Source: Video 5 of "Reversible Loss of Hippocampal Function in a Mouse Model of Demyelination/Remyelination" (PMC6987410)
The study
The authors record hippocampal neurons in mice before, during and after a diet containing cuprizone, a copper chelator that damages oligodendrocytes and is used to model demyelination. They combine slice electrophysiology with weekly two-photon calcium imaging in living mice through a window implanted over the hippocampus.

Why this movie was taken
It is from mouse 5, a female control kept on normal diet, 63 days after the start of recording. Video 4 shows the same mouse at day 6. It is a single grey-scale field of the CA1 region in a lightly anaesthetised Thy1-jRGECO1a transgenic mouse, with no stimulus given. The red calcium sensor jRGECO1a, expressed mostly in projection neurons, gets brighter when calcium rises during firing; its signal should be much weaker in the nucleus than in the cytosol. Excitation 1100 nm; acquired at 30 Hz, with pairs of frames averaged to 15 Hz for analysis; the movie's own frame interval is not stated. The printed clock runs from 0.20 to 199.47 s. No scale bar is given.

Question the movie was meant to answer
What spontaneous activity do CA1 neurons of a control mouse show at this late session, for comparison with its earlier session and with cuprizone-fed mice?

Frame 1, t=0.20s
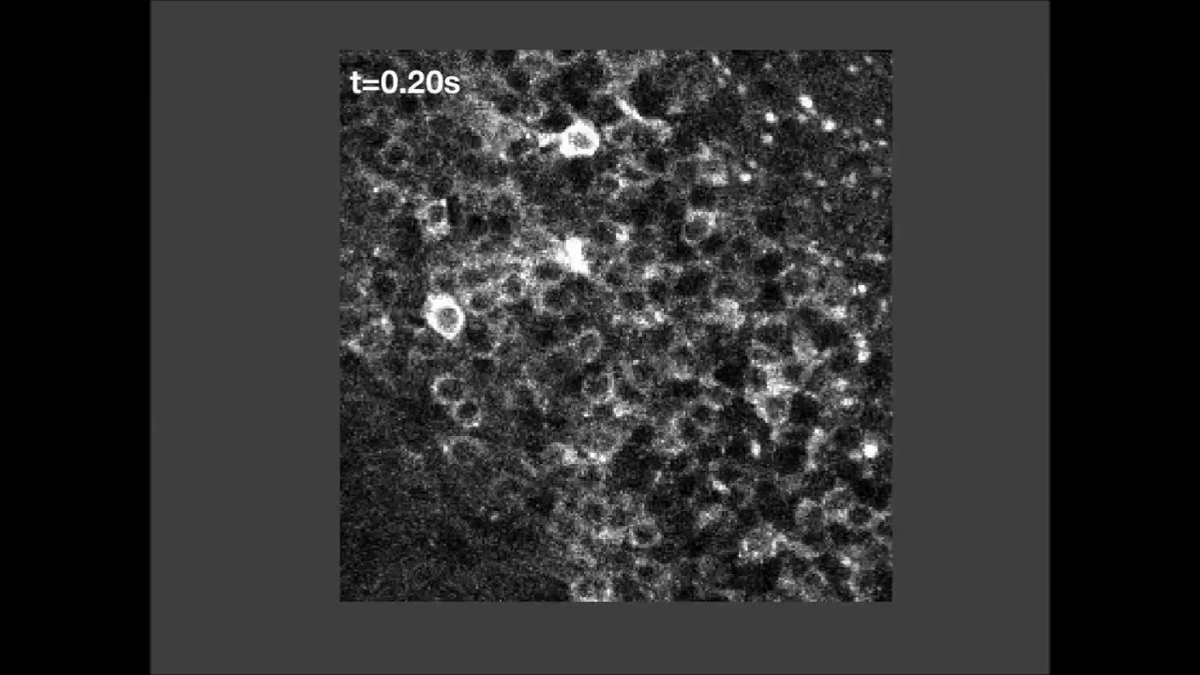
CA1 pyramidal neurons, the hippocampus's main output cells, sit here in a tightly packed layer, imaged in a living, lightly anaesthetised mouse. They integrate excitatory input from CA3 and entorhinal cortex while local interneurons restrain them, and in other work they typically fire sparsely, often in short bursts. Each spike opens voltage-gated calcium channels, and jRGECO1a brightens as calcium enters the cytosol, outlasting the spikes by a few hundred milliseconds. Oligodendrocytes and myelin are unlabelled, so cuprizone damage could be read only indirectly, through altered neuronal firing. This control mouse, on normal diet, shows what CA1 does spontaneously at day 63 without that insult.

At the start, most neurons appear to be at low calcium: their somata are faint rings of cytosolic sensor around dark nuclei, as expected when the sensor is largely excluded from the nucleus. Two somata have much brighter rings, and a third compact structure between them is bright without a clear nucleus. These may be firing, or may simply express more sensor; one frame cannot decide, and only brightening and decay would show activity. The bright dots beside the layer, where ring-shaped somata thin out, are probably dendrites or axons cut in cross-section.

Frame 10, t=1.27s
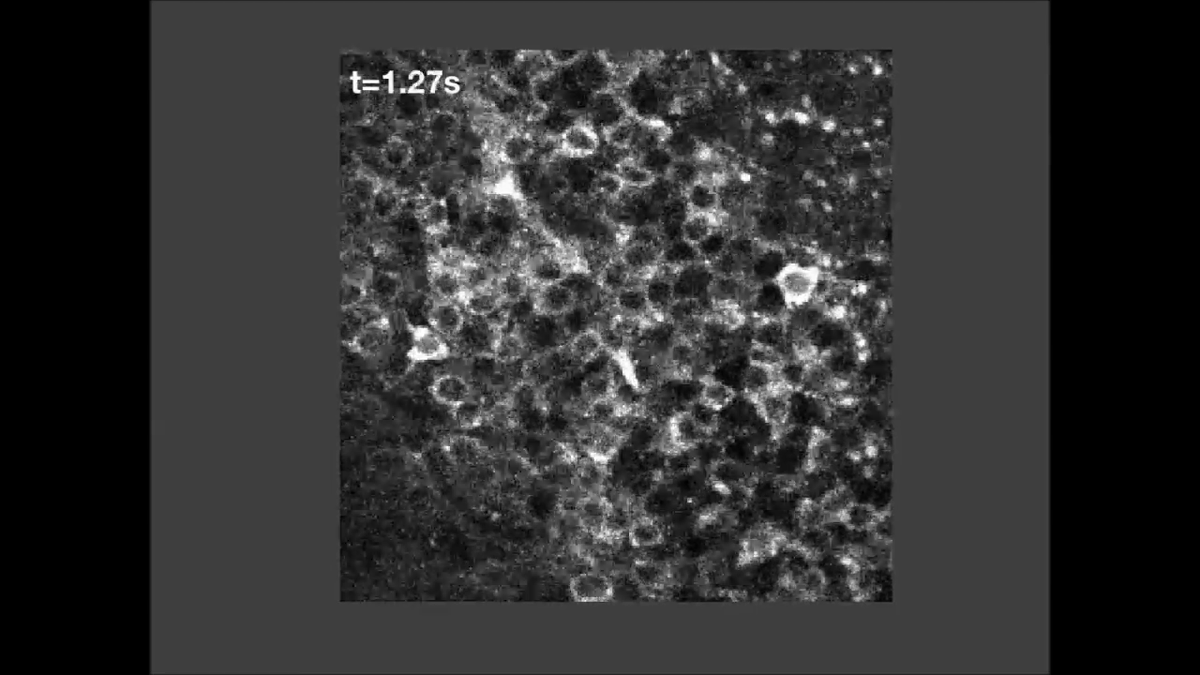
CA1 neurons are firing one after another rather than together: within about a second, one set of calcium transients fades while different cells light up. The three structures that were bright at the start all lose signal. The compact one and the lower of the two ringed somata are near background by 0.87 s, while the upper soma fades more slowly. This settles the earlier doubt: much of their brightness was raised calcium, not just high sensor expression. Such decays fit calcium being pumped out and buffered after a short burst, plus the sensor's own slow release of calcium.

By 0.87 s, a soma at the edge of the layer and a compact structure near the upper soma have brightened, and a smaller soma shows a weaker rise that largely fades by 1.27 s. Another soma and a thin, elongated profile, probably a proximal dendrite, then light up. Most neighbours stay dim, so activity is sparse, probably because inhibition and uneven excitatory input let few cells reach threshold at once.

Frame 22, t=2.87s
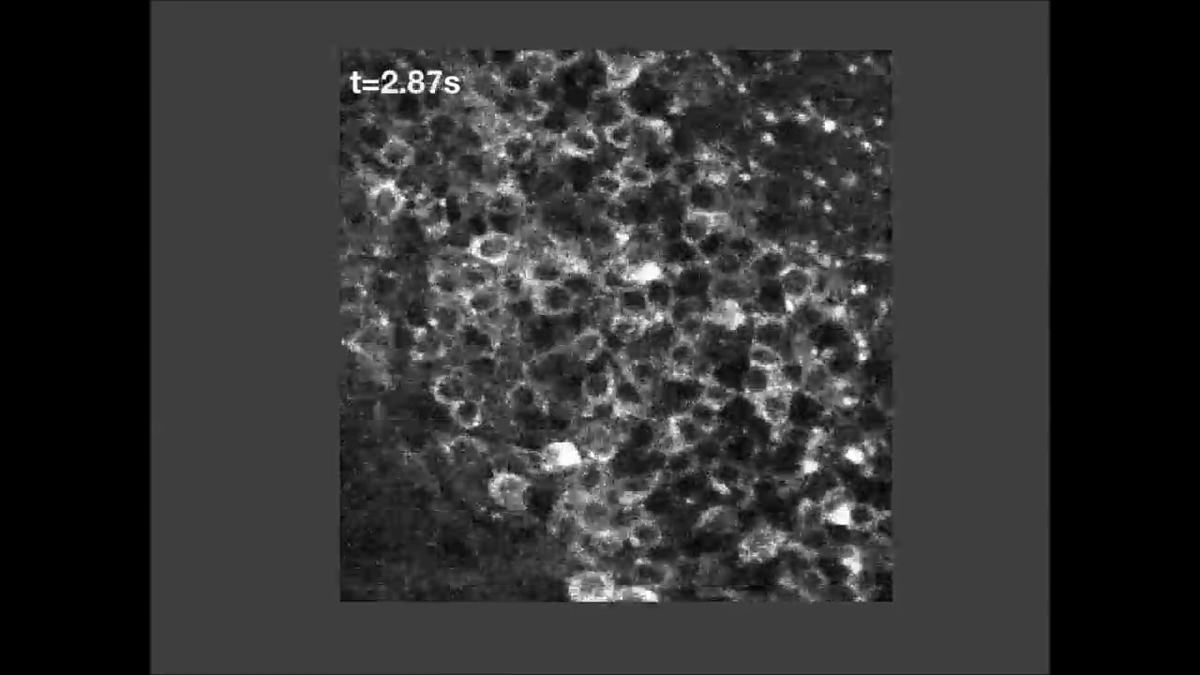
CA1 activity keeps passing from cell to cell: within 1.6 s, a largely new set of neurons fires while the last set recovers. The two ringed somata bright at 1.27 s lose about half of their rise by 1.67 s and most of it by about 2 s, as does the thin profile, as expected after brief bursts. One compact body behaves differently. It begins to rise at 1.67 s and is still very bright at 2.87 s, so it probably fires a longer or repeated burst. Its missing nucleus probably means the optical section grazes perinuclear cytosol or a thick dendrite.

Two neighbouring somata light up about 0.8 s apart, far too slowly for direct synaptic relay. CA1 pyramidal cells are also known to make few connections with one another (PMC8016109), so separately timed CA3 or entorhinal input is likelier. By 2.87 s another ringed soma and cells near the edge of the field have joined. With most neighbours still dim, no population-wide burst has appeared.

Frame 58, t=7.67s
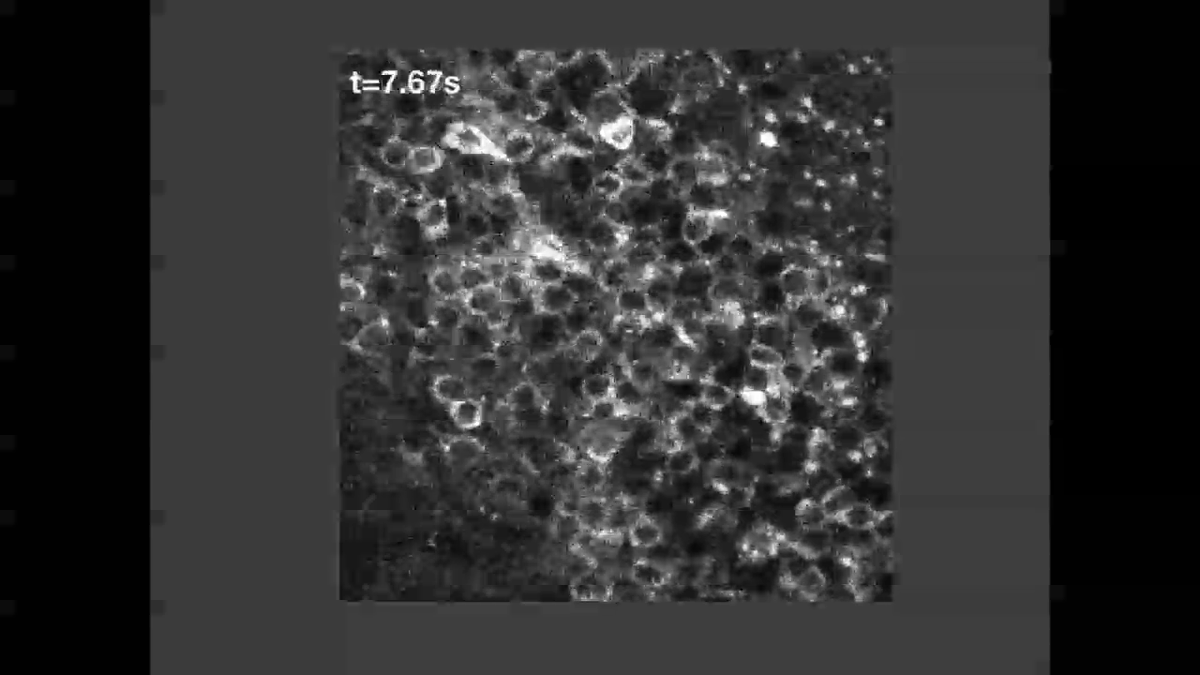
CA1 neurons keep taking turns firing, and calcium now also rises in slender processes among the somata. The compact body that stayed bright through the last interval has dimmed strongly by 3.67 s, so its prolonged burst ended while another compact profile rose. Two adjacent somata are bright together at 4.47 s. Two ringed somata higher in the layer overlap at 5.27 s, although one of them started about 0.4 s earlier. Both pairs have lost most of their signal 0.8 s later, although the lower soma of the first pair keeps some. Shared input could pair such cells, but chance overlap is also possible.

One thin process brightens weakly at about 4.1 s, then more strongly from 5.27 s for at least 0.8 s. An obliquely running one is bright by 6.47 s, while an angular soma at the left of the layer also fires. These processes are probably proximal dendrites, where back-propagating spikes or synaptic input can open calcium channels. By 7.67 s a tapered soma roughly in line with the oblique process is bright, but about a second after the process, so nothing shows that they belong to one cell. Most neighbours remain dim, so firing is still sparse and asynchronous.

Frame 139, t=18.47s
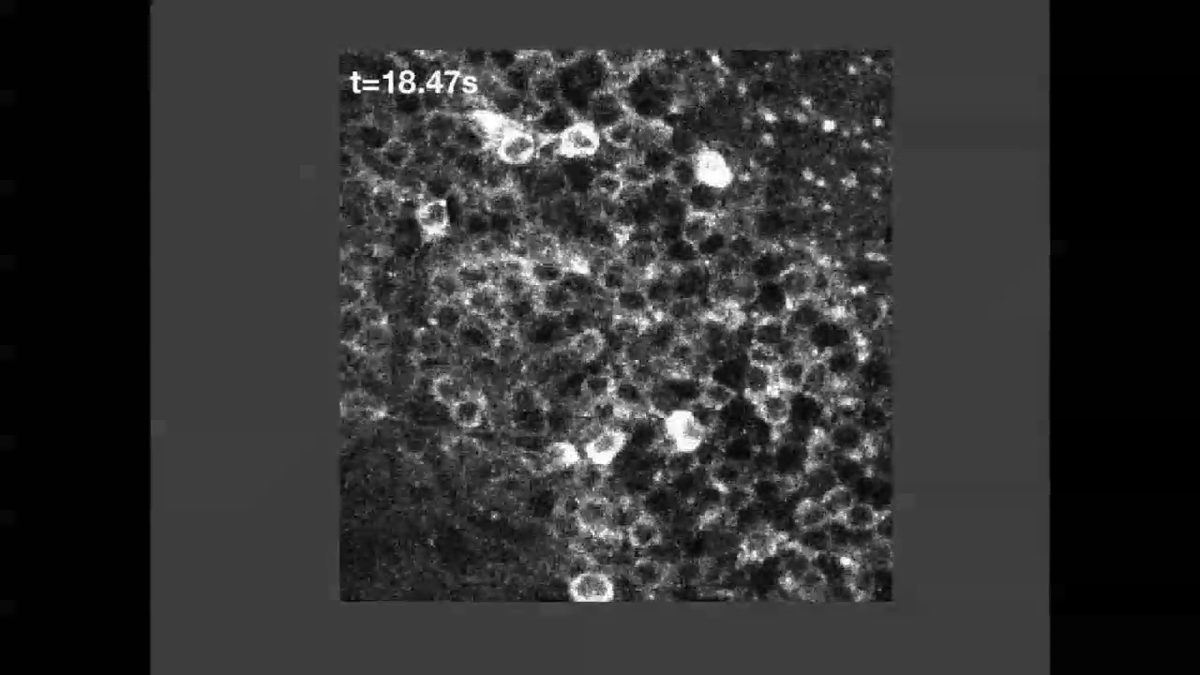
CA1 activity now waxes and wanes: several neurons fire close together, fewer are active for some seconds, then another group fires. About half a dozen somata are bright at 9.27 s, one with a stub of proximal process, and most have dimmed by 11.27 s. Only a few at a time are strongly active until about 15 s. At 16.07 s another group lights up, including a tapered soma near the top of the layer, a slender process, and a central soma bright together with the thin process tapering from it, as expected if spikes raise calcium in both. Most of this group has faded by 16.87 s. By 18.47 s about eight scattered somata and compact profiles are bright, so co-activity has risen again.

Some neurons return to activity: an angular soma at the left side of the layer is bright at about 13, 15 and 18 s and dimmer between, while another peaks near 9 s and again at 13-14 s. These are probably separate bursts. The clustering may reflect shared CA3 or entorhinal drive, or fluctuating inhibition, but independent firing could also produce it by chance. Most neighbours stay dim, so the whole layer is not firing synchronously.

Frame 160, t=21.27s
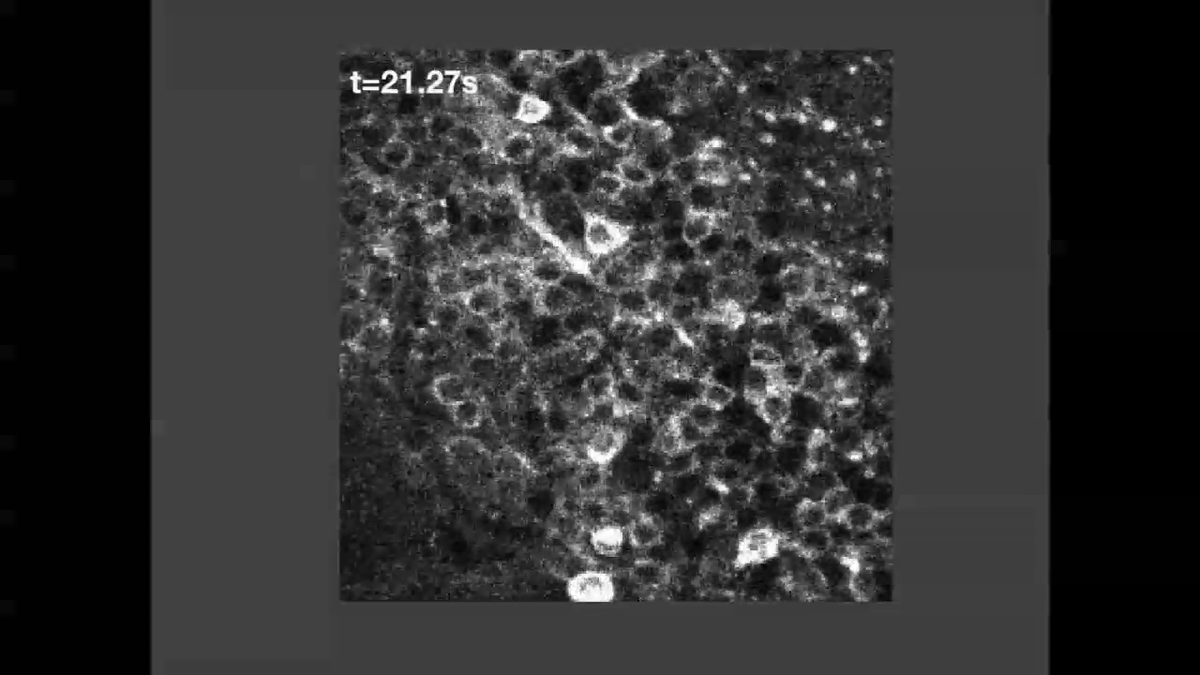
CA1 activity drops into a brief lull and then recovers, partly through neurons that have just fired. Most of the group active at 18.47 s dims within about 0.4 s, while one soma lower in the layer keeps its calcium high until 19.27 s, so it probably fired longer. Few cells are strongly bright at 19.67 s. From 20.47 s somata light up again, and about half a dozen are bright by 21.27 s.

Three of these had fired moments earlier. A tapered soma peaks at 19.27 s, fades, and returns at 21.27 s; two lower somata, bright at 18.47 s, dim and re-brighten. Repeats after about 2 s suggest separate bursts, perhaps from renewed excitatory drive to the same cells.

A compact spot at the lower end of the thick oblique process is bright at 20.87 s, and the process itself, probably a proximal dendrite, lights up along its length only by 21.27 s. Back-propagating spikes cross a dendrite in milliseconds, and neighbouring somata keep their outlines, so neither spread along one dendrite nor a focus shift explains the delay well. The spot may belong to another cell. The process passes beside the tapered soma without clearly joining it.

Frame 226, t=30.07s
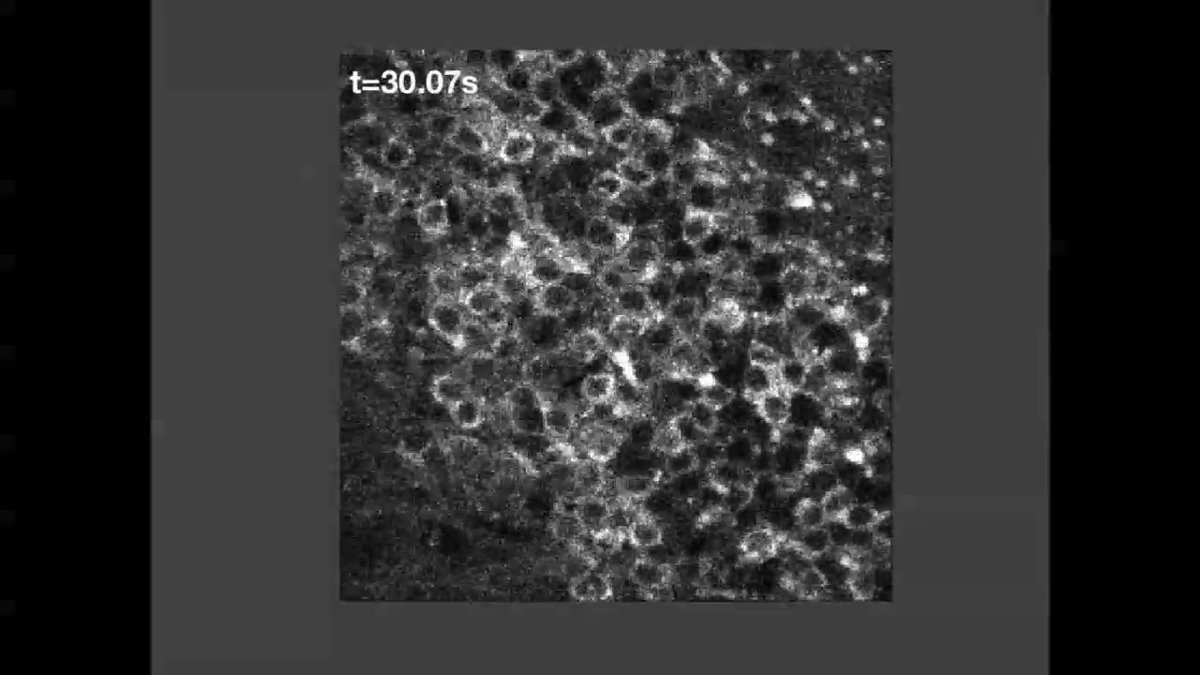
CA1 neurons fire in small, changing groups, then fall quiet again. The group bright at 21.27 s has mostly dimmed by 22.87 s, when a compact body at the right of the layer peaks. It dims, then re-brightens at 27.27 s. A soma near the left edge peaks at 24.07 and 27.27 s with a clear decline between, probably two separate bursts. Of two touching somata, the upper becomes intense at 26.87 s and the lower joins more weakly by 27.27 s; both are fading 1.2 s later. By 30.07 s few somata are strongly bright, though several compact or elongated profiles are.

At 28.47 s a cell beyond the layer's edge lights up with several processes radiating from its body, and it is gone by 30.07 s. Neighbouring somata keep their positions and outlines, so a brief calcium rise is likelier than a focus shift. It may be a displaced pyramidal neuron or, less expectedly with Thy1, an interneuron.

The thick oblique process does not simply fade after 21.27 s: it brightens again at about 23.7 s and from 28.5 to 29.3 s, dimming between. These are probably repeated bursts in its parent cell, which cannot be identified here.

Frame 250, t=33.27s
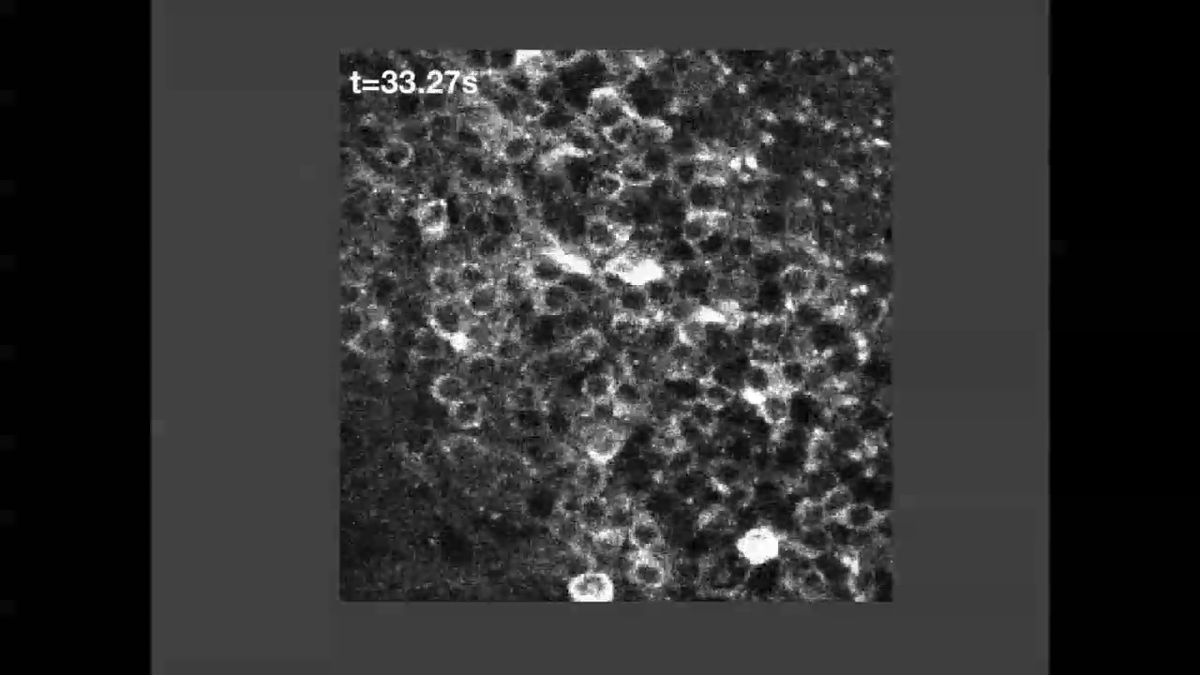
CA1 activity shifts from one small group of neurons to another within about 3 s, and the second group includes more strongly bright cells. A central soma brightens by 30.47 s. Two somata to its left and one at the lower edge are bright with it at 31.27 and 31.67 s, then all four dim by 32.07 s. Their overlap could reflect shared excitatory input, though the central cell starts first.

By 32.87 s a compact body beside the central soma is intensely bright. The soma's ring is still visible but dimmer, so this is probably another neuron. At 33.27 s an elongated neighbour joins, and the lower-edge soma re-brightens, probably with a second burst.

A soma low on the right changes from a ring to a nearly solid disc within 0.4 s, which suggests a large calcium rise. Its nucleus need not have filled with sensor: bright cytosol above and below, plus display saturation, could hide it. Most of the layer stays dim.

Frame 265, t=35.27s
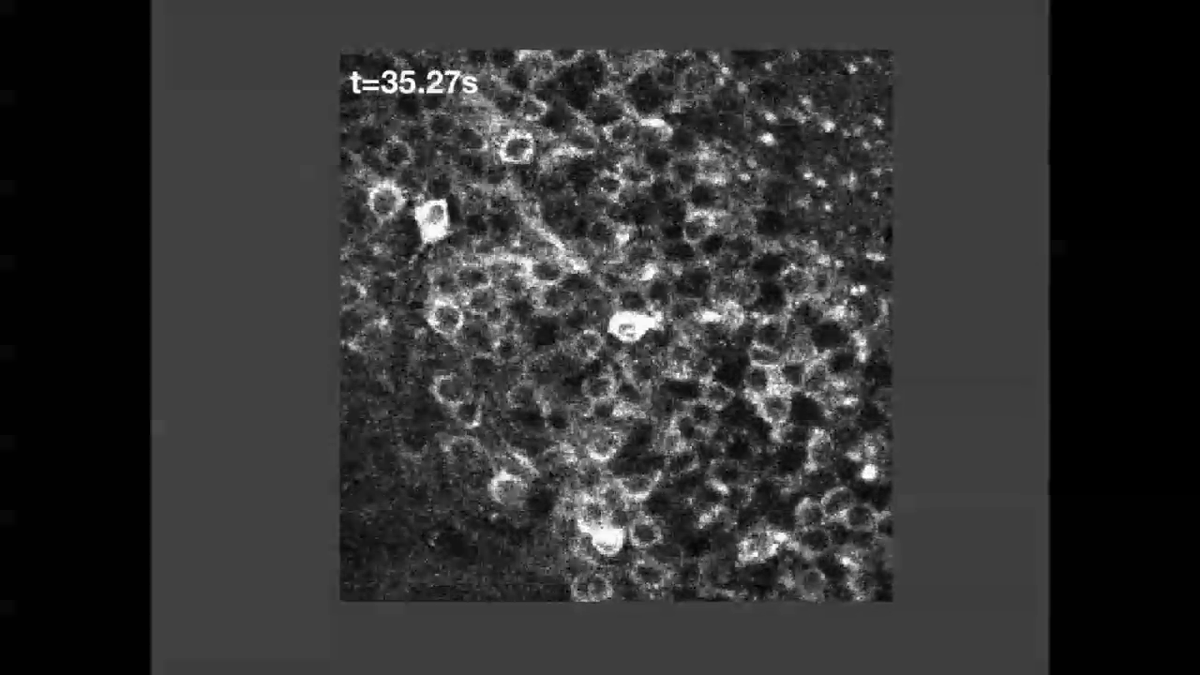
CA1 activity falls into a short lull, then a new group of neurons fires almost together. The bright cells of 33.27 s decline over about a second, while a compact body higher in the layer and a lower ringed soma peak briefly at 33.67 s. By 34.47–34.87 s few somata are strongly bright. Within the next 0.4 s, at least five scattered somata brighten, two of them intensely. Shared excitatory input or a brief release from inhibition could align them, but most neighbours stay dim.

As the solid disc low on the right dims, its darker centre and ring reappear, which supports intense cytosolic calcium masking the nucleus rather than sensor filling it.

The thick oblique process brightens along its length at 34.87 s, together with a second slender process converging on it. The elongated neighbour noted at 33.27 s lies at its lower end, but it was bright while the process was dim and had faded by 34.47 s, before the process lit up. It is therefore probably a separate structure rather than part of that probable dendrite.

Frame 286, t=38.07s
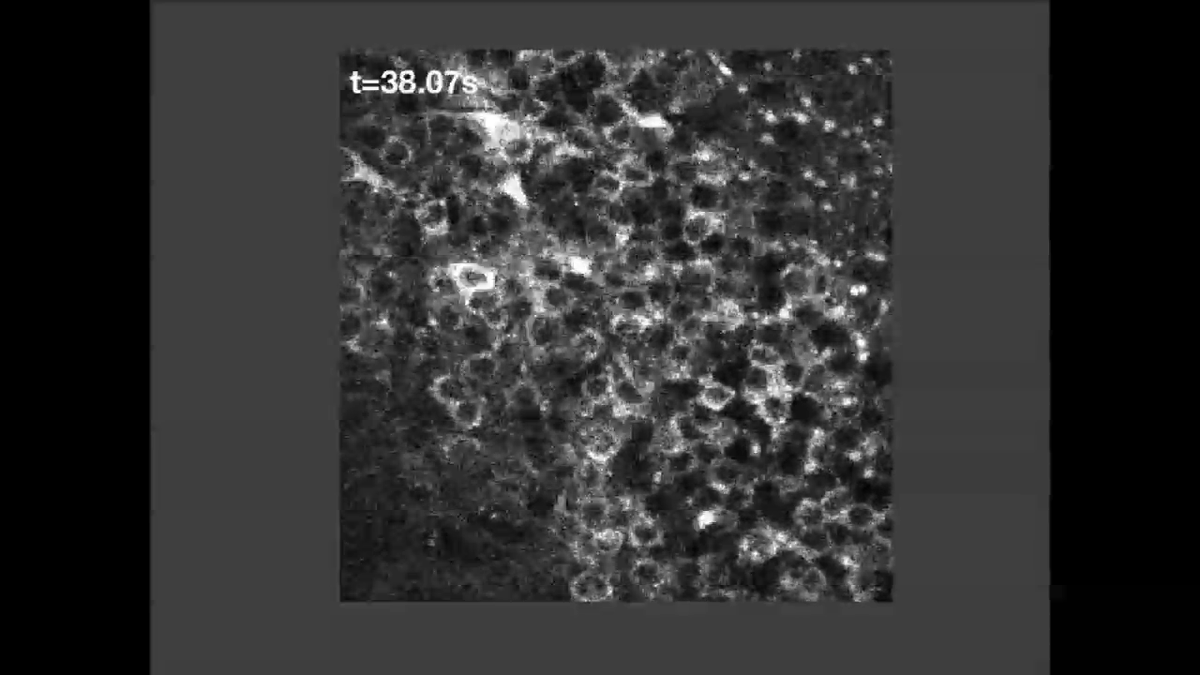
CA1 neurons hand activity on to new cells again: after the near-simultaneous group at 35.27 s, strongly bright somata appear mostly one or two at a time, while several tapered and compact profiles also brighten around 36.5 s. The 35.27 s group does not recover in step: the angular soma at the left of the layer is nearly dim by 36.07 s, while the central soma with a short process stays intense to 35.67 s and fades over about another second. It probably fired longer, which argues for loosely shared drive rather than tight synchrony.

A soma below it goes from faint to intense within 0.4 s, by 36.07 s, then declines for more than a second, the fast rise and slow decay expected after a brief burst.

The oblique process loses signal along its length, yet a compact spot at its lower end is bright from 37.27 s and fading by 38.07 s. This could be local dendritic calcium or a separate overlying cell. By 38.07 s a ringed soma and two tapered profiles, probably somatic edges or dendrite bases, have lit up, while most neighbours stay dim.

